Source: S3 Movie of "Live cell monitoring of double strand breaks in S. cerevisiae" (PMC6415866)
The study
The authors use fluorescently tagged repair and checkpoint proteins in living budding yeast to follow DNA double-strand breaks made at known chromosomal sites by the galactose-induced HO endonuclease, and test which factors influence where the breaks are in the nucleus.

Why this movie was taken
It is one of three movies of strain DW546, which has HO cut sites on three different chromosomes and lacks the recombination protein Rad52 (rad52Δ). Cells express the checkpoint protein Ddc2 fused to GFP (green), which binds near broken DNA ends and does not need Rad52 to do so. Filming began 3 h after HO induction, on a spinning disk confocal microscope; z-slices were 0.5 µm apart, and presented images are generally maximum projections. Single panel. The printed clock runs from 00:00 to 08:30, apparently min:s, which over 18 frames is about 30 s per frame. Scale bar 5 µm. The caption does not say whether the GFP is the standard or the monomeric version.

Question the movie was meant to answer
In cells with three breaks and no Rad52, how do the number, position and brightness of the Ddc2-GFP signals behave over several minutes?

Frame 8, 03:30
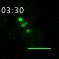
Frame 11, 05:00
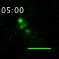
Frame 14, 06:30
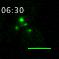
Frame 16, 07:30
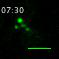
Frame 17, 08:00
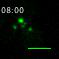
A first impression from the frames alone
Two Ddc2 sites come together without Rad52 and stay unsplit for about 5 min, with roughly additive signal. Seen: two foci about 0.9 µm apart at 02:30 touch at 03:00 and form one spot at 03:30. This spot is briefly two-lobed at 04:00, then compact to the end. Per the notes it carries about 1.5-1.7 times the earlier bright-focus signal, close to the sum of the two. Known: Rad52 normally helps gather breaks into shared centres. Inference: some pairwise clustering may persist without Rad52, through checkpoint or RPA-bound assemblies, shared anchoring, or rejoined ends or sisters. The two lobes at 04:00 suggest sites lying side by side rather than fully fused. GFP dimerisation and overlap in depth are the main alternatives.

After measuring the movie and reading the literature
Two DNA-break spots join without Rad52
In one of three filmed yeast cells lacking the repair protein Rad52, two glowing spots that mark DNA damage drift together and stay unresolved for five minutes with about their summed brightness, an instance of the Rad52-independent merging already reported in the source paper, with the cause of the long contact untested.

What is missing comes first: raw z-stacks, labelled cut sites and a monomeric-GFP rad52Δ movie are not available, so this work can show that two sites joined, not why they stayed together.

In this rad52Δ cell, Ddc2-GFP marks about five sites. The brightest and its dim neighbour begin about 1.2 µm apart, come to 0.72 µm at 02:00, part to 0.95 µm at 02:30, touch at 03:00 and are unresolved for the last 11 frames. Five sites become four. Their signals sum to about 3870 before contact and the joined site gives about 3800 in the next six frames, while the total hardly changes, so the partner did not simply fade. Against a clean sum, a plain aperture shows no jump at contact, and the joined site later exceeds the sum by 7-20% while the neck site loses about a third. Two lobes are visible only at 04:00.

This is one event in one of three rad52Δ cells. Measured the same way, S2's closest pair is at or below 0.6 µm for at most two frames in a row and S1's for one. Three RAD52 cells show stable numbers by eye, and eight more RAD52 movies were not opened.

Chance contact remains my leading explanation, at about 50%. Another pair in this cell stayed close for five minutes and then parted. In simulation, five independent sites with moderate steps give such a contact in 9-55% of movies. But a particular contact lasts that long in only 2-19%, and in at most 2.4% at the fastest steps measured, which are upper bounds because they include fitting error and, in part, turning of the nucleus. A tether is therefore neither shown nor excluded.

The source paper already makes the main point: Ddc2 foci coalesce and dissociate without Rad52, and single foci carry the summed signal of three. It gives no lifetime for this cell. Its strain table lists DW546 with ordinary eGFP, which can dimerise; the paper's monomeric control left the single-focus fraction unchanged but shifted two-focus cells towards three. The paper attributes cells with more than three foci to spontaneous lesions, so the joined sites need not be two HO breaks. Rad52-droplet fusion looks similar but needs the protein missing here.

I rate the observation confirmed, the Rad52-independent proximity supported for this one cell, and any clustering mechanism untested: an instance of a result already in the source paper.

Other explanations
(1) Rad52-independent tether (RPA or checkpoint assembly, shared anchoring, sisters, or two ends of one break): about 25%. For: the contact is long if the fast steps are right. Against: 0 of 2 other rad52Δ cells show it; no tether component was imaged. (2) GFP dimerisation as main cause: about 12%. For: S1 Table lists DW546 as eGFP, not A206K. Against: single-focus fraction unchanged with monomeric GFP, though 2-focus cells fell and 3-focus cells rose, so a part is possible. (3) Overlap in depth only: about 10%. Near-additive signal argues against it, since a maximum projection does not add separated slices, but lateral offset of about 0.4 µm and compression prevent exclusion. (4) B fading while A brightens independently: about 3%; needs an accidental match, and B is visible until contact.

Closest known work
Nearest: PMC6415866 (opened), the source: same strain and movie, reports Rad52-independent coalescence and population additivity. Left as new: only the track, 5 min contact and within-cell sum for one cell. PMC7000754 (opened, passages): Rad52 droplets at damage sites fuse into a repair centre with microtubule filaments; same merging, but Rad52-based. PMC7924958 (opened, passages): two breaks give a Rad52 focus of twice the volume, consistent with fusion, while Rfa1 moves like the focus and damaged DNA; same additivity, Rad52 present. PMC10113159 (search abstract only): RPA condensates at telomeres; a possible, untested tether.

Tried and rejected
Slowing after joining: median step 0.28 to 0.18 µm, p = 0.16, not shown. Lasting two-lobed structure after frame 10: not supported. Earlier claim that chance easily explains the contact: narrowed after simulation at measured steps. Earlier statement of 0.5-2 min contacts in S2: replaced by counted runs. Automatic peak counter: over-smoothed close spots and counted noise in S6; unused. Free-width greedy fits merged neighbours before contact; replaced by fixed-width fits.

